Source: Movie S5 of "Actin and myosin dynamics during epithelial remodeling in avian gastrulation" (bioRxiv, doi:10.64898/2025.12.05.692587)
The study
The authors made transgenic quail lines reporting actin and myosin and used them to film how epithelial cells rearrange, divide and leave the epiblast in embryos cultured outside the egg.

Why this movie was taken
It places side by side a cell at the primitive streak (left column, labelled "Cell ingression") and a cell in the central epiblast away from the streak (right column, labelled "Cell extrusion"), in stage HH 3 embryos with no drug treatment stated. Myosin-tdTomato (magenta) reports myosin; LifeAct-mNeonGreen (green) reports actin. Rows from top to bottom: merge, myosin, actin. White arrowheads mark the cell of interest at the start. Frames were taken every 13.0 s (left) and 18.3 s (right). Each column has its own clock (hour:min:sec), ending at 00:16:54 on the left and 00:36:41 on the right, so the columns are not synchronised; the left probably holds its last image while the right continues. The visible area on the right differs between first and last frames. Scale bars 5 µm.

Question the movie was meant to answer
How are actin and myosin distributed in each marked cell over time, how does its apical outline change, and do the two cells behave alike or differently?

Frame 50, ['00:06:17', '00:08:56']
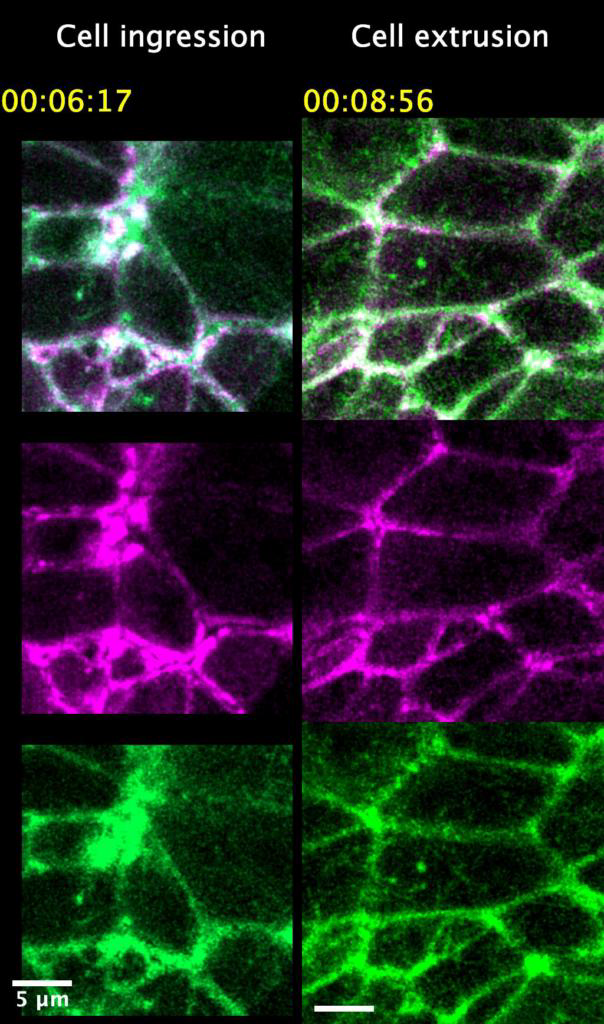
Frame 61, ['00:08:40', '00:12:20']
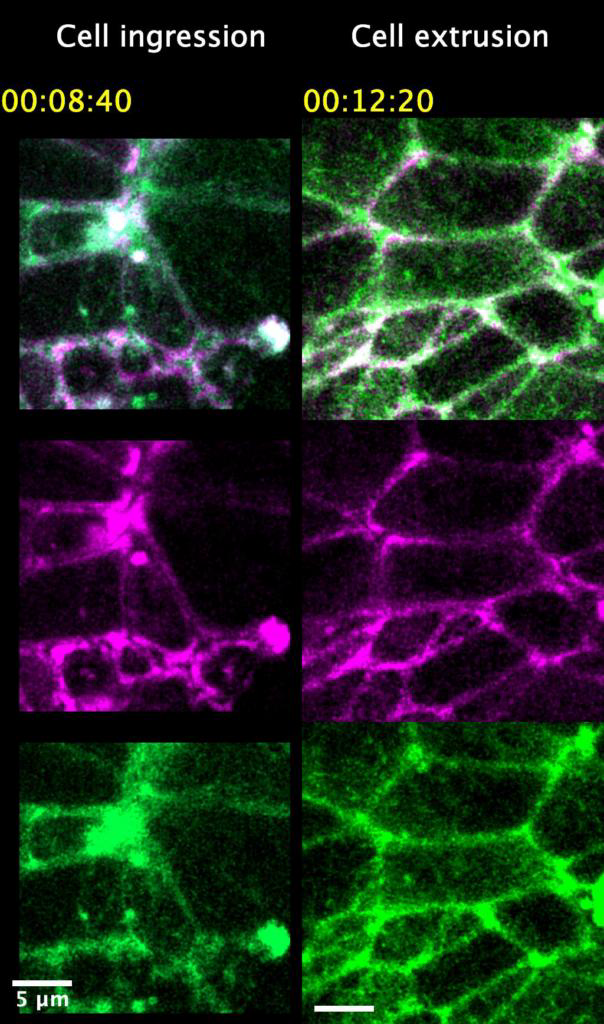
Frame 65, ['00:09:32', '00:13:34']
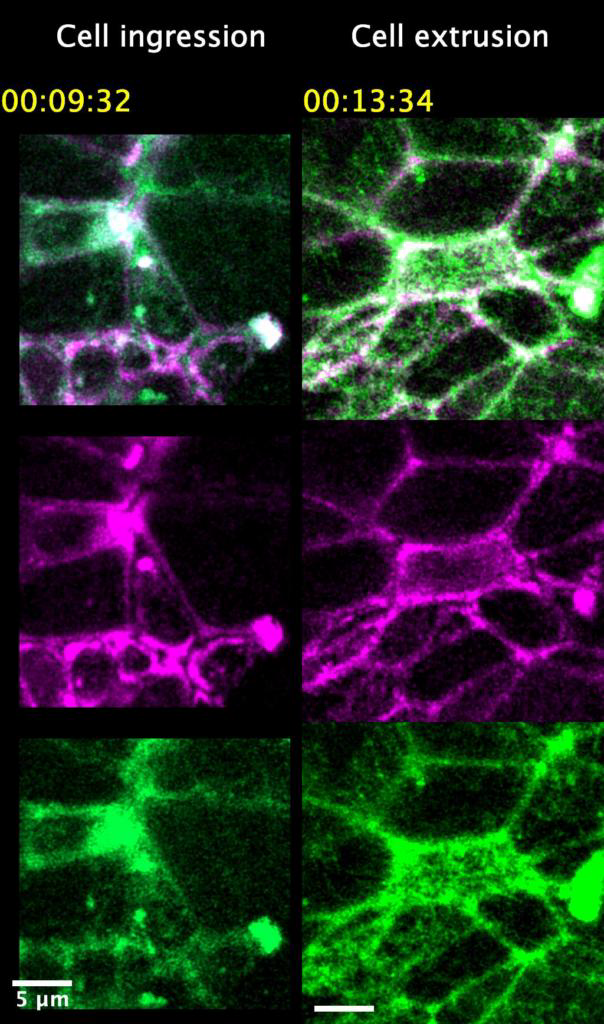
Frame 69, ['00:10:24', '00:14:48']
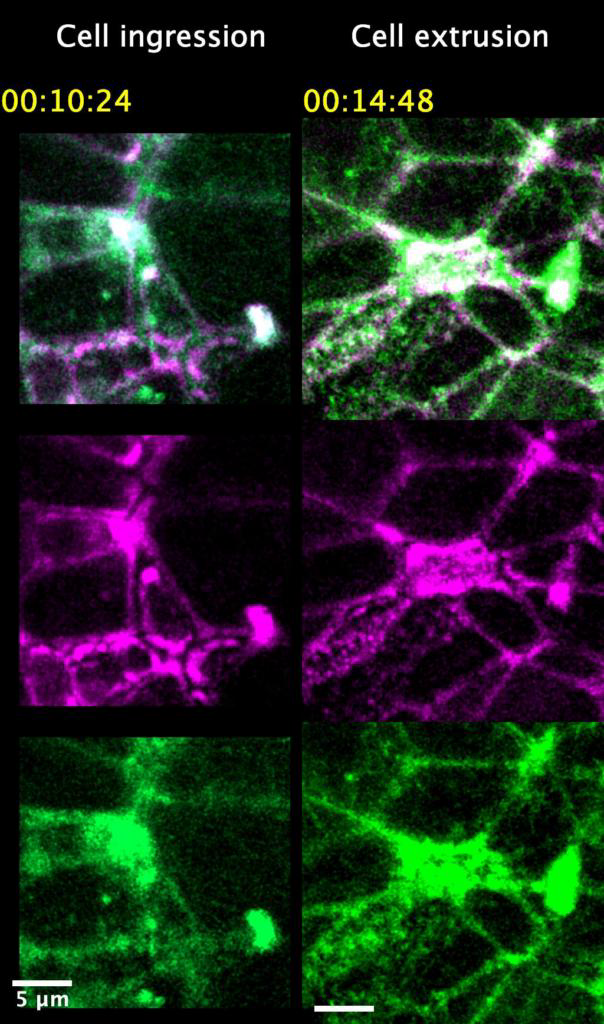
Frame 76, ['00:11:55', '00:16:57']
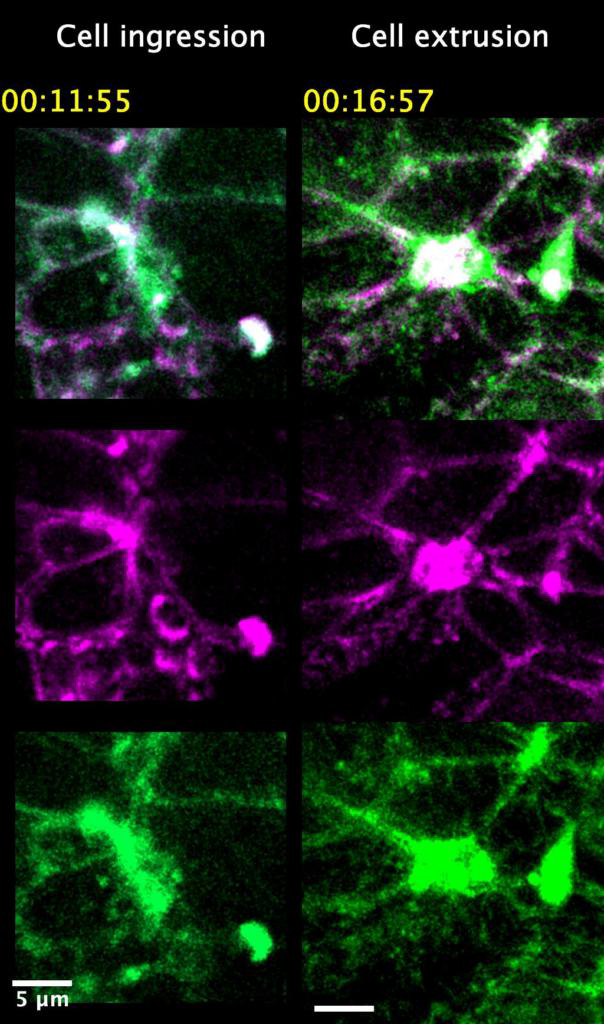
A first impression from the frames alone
Actin fills the apex before medial myosin is evident, following a small junctional rearrangement. Seen: a shared corner splits into two vertices, LifeAct then rises over the whole apex by about 12:20, and medial myosin becomes clear only near 13:34, just as contraction becomes fast. Inference: an early signal may assemble an actin scaffold on which myosin later acts, making LifeAct an early predictor of commitment. LifeAct sensitivity, display saturation or crowding could mimic the order. Causality between the neighbour exchange and commitment is unproven.

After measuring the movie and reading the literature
Actin often fills dying cells' tops before myosin
In 7 of 10 dying cells followed in two quail movies, the centre of the top surface brightened for actin about 20 to 60 seconds before it brightened for myosin, but whether that actin helps the cell shrink or builds a base for myosin was not tested.

When an epiblast cell dies in the gastrulating quail, its apical surface fills with actin and myosin and collapses within minutes. The first reader proposed that actin comes first, after a small junction rearrangement, and forms a scaffold for myosin. The tests that a scaffold or commitment claim needs (myosin or actin inhibition, Rho and caspase sensors) cannot be run on these movies, and the junction split was seen only by eye, so those parts stay untested.

The order itself is mostly supported. In 7 of 10 cells, medial LifeAct passes 10, 20 and 50% of its rise more than one frame before myosin: the main cell of Movie S5 (64/37/20 s), two cells before drug and four after camptothecin in Movie S12 (18-53 s). Two further cells lead at 20% only, and one shows no lag, although its baseline is too disturbed to judge. Ordinary pixels put the channel offset near a tenth of a frame. After correction for area and for neighbours or field, actin remains ahead in all four cells tested.

Several measurements count against a strong reading. Dividing by neighbours cuts the main cell's lag to 25/16/10 s. Its first LifeAct rise, at frames 58-60, is matched by neighbours and is not a usable early sign; the cell stands out from 61. Cells were chosen because they could be followed, and regions were placed by hand.

The timing of contraction also needs correction. The main cell loses 11-14% of its area per frame from frame 61, well before 13:34, and has lost 37% when area-corrected medial myosin is 1.15. One S12 cell behaves alike: half its area is gone without net myosin gain. Another contradicts it, with myosin up 25% at 7% area loss, and a third is ambiguous. Constriction before medial myosin is therefore seen in 2 of 4 cells and is no rule. Junctional or already-present myosin could drive it.

The paper describes actin and myosin accumulating together and draws them mixed in its model. Fig. 3G at 01:08 pictures the green-first stage without remark, and the supplementary extrusion figures plot area and frequency only. The nearest paper opened, on fly notum, already reports constriction before myosin enrichment, but there actin is late too. What is left as new is a short actin-first interval inside a medial plaque, not found in a limited open-access search. A decisive count would use both raw channels in the authors' 24 untreated and 16 camptothecin cells.

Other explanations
1. Probe sensitivity or background: one joint rise crosses detection earlier in green. For: myosin baseline is bleaching and offset is unknown. Against: each channel scaled to its own rise still lags at 50% in 7 of 10. About 25%.
2. Sequential channels: offset 0.1 frame; G shows no lag on the same instrument. Below 5%.
3. Crowding by shrinkage: actin stays above 1 and ahead of myosin after area correction in 4 of 4. Below 10% as whole cause.
4. Regional or focus brightening: explains at least part of the main cell's rise at frames 58-60 (neighbours 1.4-1.9-fold); S12 fields were flat to about 10% while F, Lx and U2 rose. About 40% for frames 58-60, below 10% for the order.
5. Early green is blebs or protrusions, not contractile cortex. Not tested; about 25%.
6. Neighbour exchange triggers extrusion. One unmeasured event; about 5%.

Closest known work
PMC9233712 (Nat Commun 2022; opened, passages), the nearest: fly notum, caspase-dependent extrusion; constriction starts with no change in actin, myosin or Rho; both rise late with a cable; microtubule loss starts constriction. Same: constriction can precede myosin enrichment, already known. Different: actin is late too, and forms a cable, not a medial plaque. Left as new: the short actin-before-myosin interval inside a medial apical plaque.
PMC7810754 (Nat Commun 2021; opened, passages): MDCK apoptotic extrusion; lamellipodia and cables mainly in neighbours; no such order in the dying apex in the passages read.
Actin-then-myosin order in other contracting cortices is a lead from memory, not checked.

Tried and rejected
Constriction before myosin as a general rule: rejected after measuring three S12 outlines; F contradicts it. The frame-60 actin excess as a cell-specific sign: rejected, neighbours rose as much. Channel delay: rejected. Watershed lost the target's left border after about frame 61; hand outlines used. Myosin onset against frames 42-54 was misleading because of bleaching. S12 arrowheads D, E, I, J, M, B, P, Q, R, S, O were viewed, not measured (edge of frame, debris, or not followable); others were not viewed. H, K, N, A, G and U1 were not area-corrected.

